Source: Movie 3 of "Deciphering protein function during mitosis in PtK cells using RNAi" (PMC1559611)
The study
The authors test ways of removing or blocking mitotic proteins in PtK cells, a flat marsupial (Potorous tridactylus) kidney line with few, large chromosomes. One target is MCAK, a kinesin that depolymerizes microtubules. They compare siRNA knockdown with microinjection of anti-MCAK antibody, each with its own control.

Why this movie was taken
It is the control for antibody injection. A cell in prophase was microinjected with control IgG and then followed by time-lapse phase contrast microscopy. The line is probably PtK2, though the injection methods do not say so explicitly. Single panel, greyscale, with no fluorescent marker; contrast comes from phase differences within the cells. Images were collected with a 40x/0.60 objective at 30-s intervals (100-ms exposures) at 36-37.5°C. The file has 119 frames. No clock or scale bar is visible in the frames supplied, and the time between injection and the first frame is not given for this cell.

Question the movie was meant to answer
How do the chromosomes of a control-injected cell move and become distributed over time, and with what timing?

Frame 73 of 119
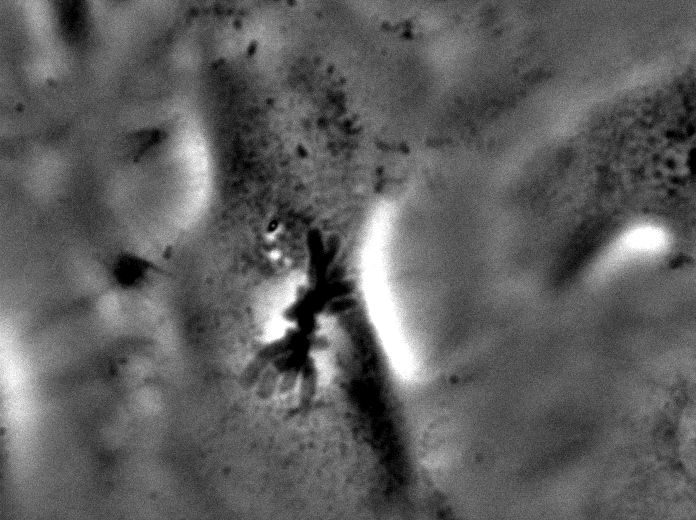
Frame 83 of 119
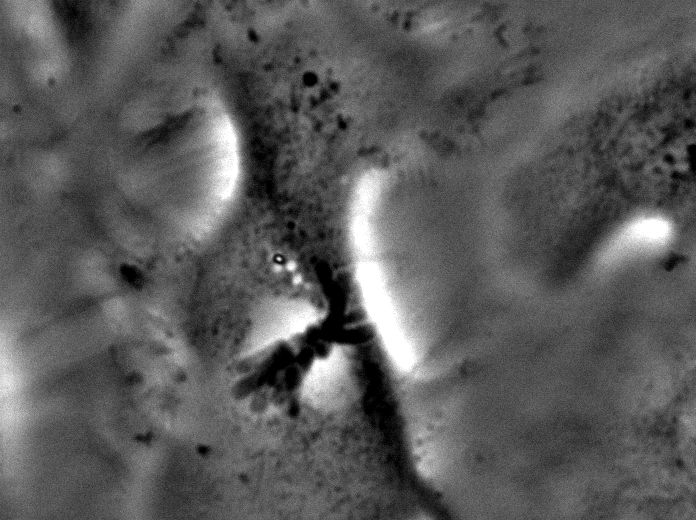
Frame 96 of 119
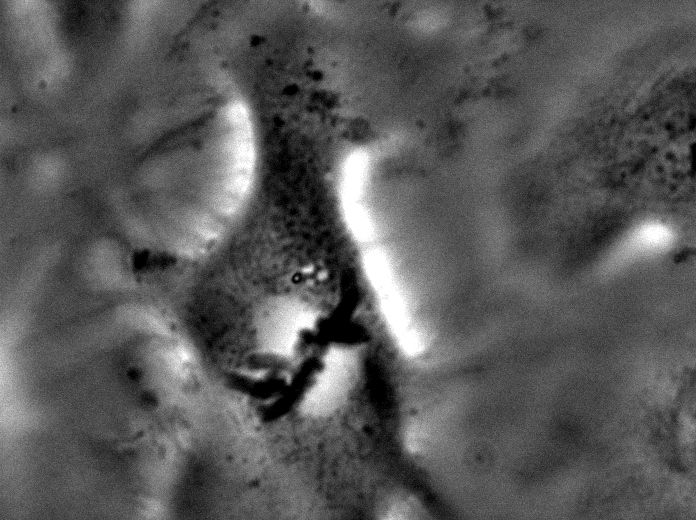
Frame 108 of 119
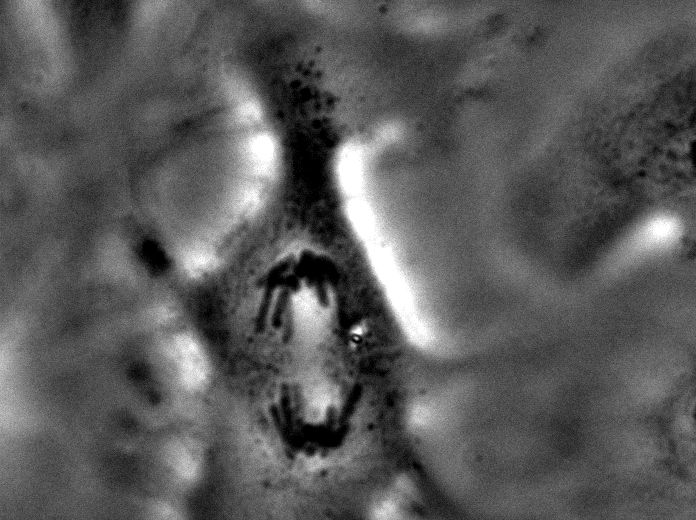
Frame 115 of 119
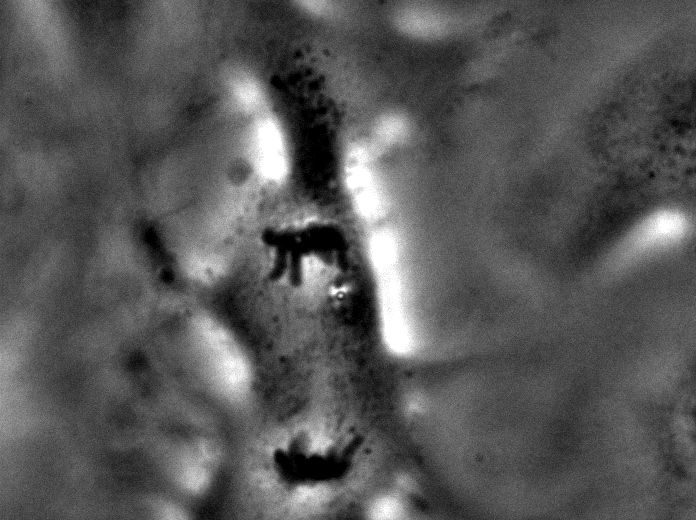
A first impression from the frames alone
The spindle turns in two phases in one direction: slowly or intermittently in metaphase, then quickly once sisters separate. Seen: the plate tilts slowly through metaphase and stays oblique to the cell. After the plate breaks up (about frames 98-100), the separation axis swings 35-40 degrees in about 3 minutes, in the same direction as the earlier tilt, and lines up with the long axis of the cell. The droplets move round in the same sense. Established: astral microtubules with cortical dynein, and cell shape, can orient spindles, and anaphase elongation can align a spindle by itself. Inference: the orienting torque may already act in metaphase but be resisted until cohesion is lost, either because the wide plate with its long arms jams in the narrow cell or because cortical pulling rises at anaphase. Coupling between cohesion loss and rotation rate is not explained by the background.

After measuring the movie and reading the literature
Spindle swings into line as chromosomes separate
In one control-injected kangaroo-rat kidney cell the oblique spindle drifted and wobbled during metaphase, then turned about 28-36 degrees in roughly four minutes, starting within about half a minute of the sister chromosomes coming apart; a second control cell did not show this.

The fast turn at sister separation is present in one of two measurable cells. The other, a control-siRNA cell, speaks against a general rule, and the tests that would identify the force (labelled poles, astral microtubules and motors, or their removal) cannot be run on these phase movies.

In the IgG-injected PtK cell the spindle lies obliquely in metaphase and then swings into line as the chromatids part. Frames are not duplicated and the background hardly drifts; a brightness jump at frames 87-89 precedes the swing.

The 'slow phase in the same direction' is weaker than reported. By the clear zones beside the plate, the axis reaches 60° at frame 92 but turns back to 52.5° by 96. Net drift is about 0.7°/min, with spells of +3 and -4°/min; a second proxy gives only about 6° in all. This is a wobble around a small drift.

The fast phase is clear: 53°, 62°, 72°, 83° and about 90° at frames 97, 100, 103, 105 and 107, by clear zones, hand-marked kinetochores and chromatid sets in turn. A three-segment fit puts the acceleration at frame 98.5 (97.5-99.5) and the stop at 107, at 7.7°/min. Paired dots loosen at 97-98 and sisters are apart by 100-101, so the two events coincide and their order is unresolved. The swing is 28-36°, depending on the metaphase proxy. Droplets turn about twice as far and slip, so they are not proof of rigid rotation.

The cell's midline was already at 86-89° before anaphase and stayed there, so the spindle moved to an existing cell axis. That estimate is rough, since the lower end is out of frame and some wall points are misplaced.

In movie 1 the spindle aligned before separation, the last 15° with a formed plate, and settled about 10° the other way afterwards. Movies 2 and 4 cannot be scored.

The likeliest explanation is late alignment to cell shape by cortical pulling, which is known to change at anaphase, perhaps eased by collapse of the plate. Elongation alone is a poor sole cause, because the turn ends before most of it. Jamming of the plate stays possible in this cell. All forces are inferred.

The paper passages I read do not treat orientation. Figure 3B 'control anaphase' appears to be one still of this cell after most of the swing; Figure 2 is fixed siRNA material. Correction of oblique divisions after anaphase onset is published in epidermis, and metaphase alignment in Xenopus. What is left as new is a 30-s time course in one PtK cell.

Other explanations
1. Plate or arms jam against the walls and cohesion loss frees them: about 20%. For: right-hand arms lie beside the right wall until about frame 100. Against: in movie 1 the plate also spans the cell, yet the spindle turned about 15° with a formed plate before anaphase. No test possible here; may combine with the best explanation.

2. Elongation alone aligns the spindle: about 10% as sole cause. Against: the turn ends by 106-107 with sets about 108-129 px apart; they reach 238 px by 119 with no further turn. Pole separation itself is unmeasured, so not excluded.

3. Apparent swing from unequal chromatid movement with still poles: under 5% for the whole swing. Sets end at 88-91° and two metaphase pole proxies give 53° and 62°. Poles are unlabelled, so part of the size could be apparent.

4. Drift, splice or refocus: not the cause.

5. Injection or droplets: untestable with one IgG cell. Droplets over-rotate and slip, which fits passengers better than drivers (inference).

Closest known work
NEAREST: PMC6959978 (passages opened): epidermal cells that enter anaphase obliquely reorient strongly afterwards; it also cites MDCK out-of-plane divisions corrected during anaphase. Same: correction after anaphase onset. Differs: mostly telophase, up to 1 h, 5-min frames, relative to basement membrane. Left as new: only the 30-s time course in one flat PtK cell.

PMC4169663 (passages opened): review of LGN-independent anaphase NuMA/dynein, proposed to limit the effects of metaphase misorientation. Same: late orienting force. Differs: no such kinetics.

PMC5839792 (passages opened): reports, citing Larson & Bement 2017, that Xenopus spindles turn slowly to the long axis in metaphase. Like movie 1; movie 3 enters anaphase misaligned.

PMC11165716 (passages opened): Drosophila steric hindrance by spindle length in elongated cells; its 'anaphase rotation' is of the cell axis towards the spindle, the reverse of this.

No PtK case with rate change at separation appeared in the searches, which match titles and abstracts only.

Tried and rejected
Plate dark-pixel axis: too noisy. Interzone axis while nearly round: unreliable in movie 3 frames 102-106 and movie 1 frames 51-53. Droplets as rigid markers: over-rotate and slip. Chromatid-set centroids in movie 1: dark cytoplasm merges with chromosomes. Drift, splice or duplicate frames as cause: rejected. Angles in movies 2 and 4: not readable.

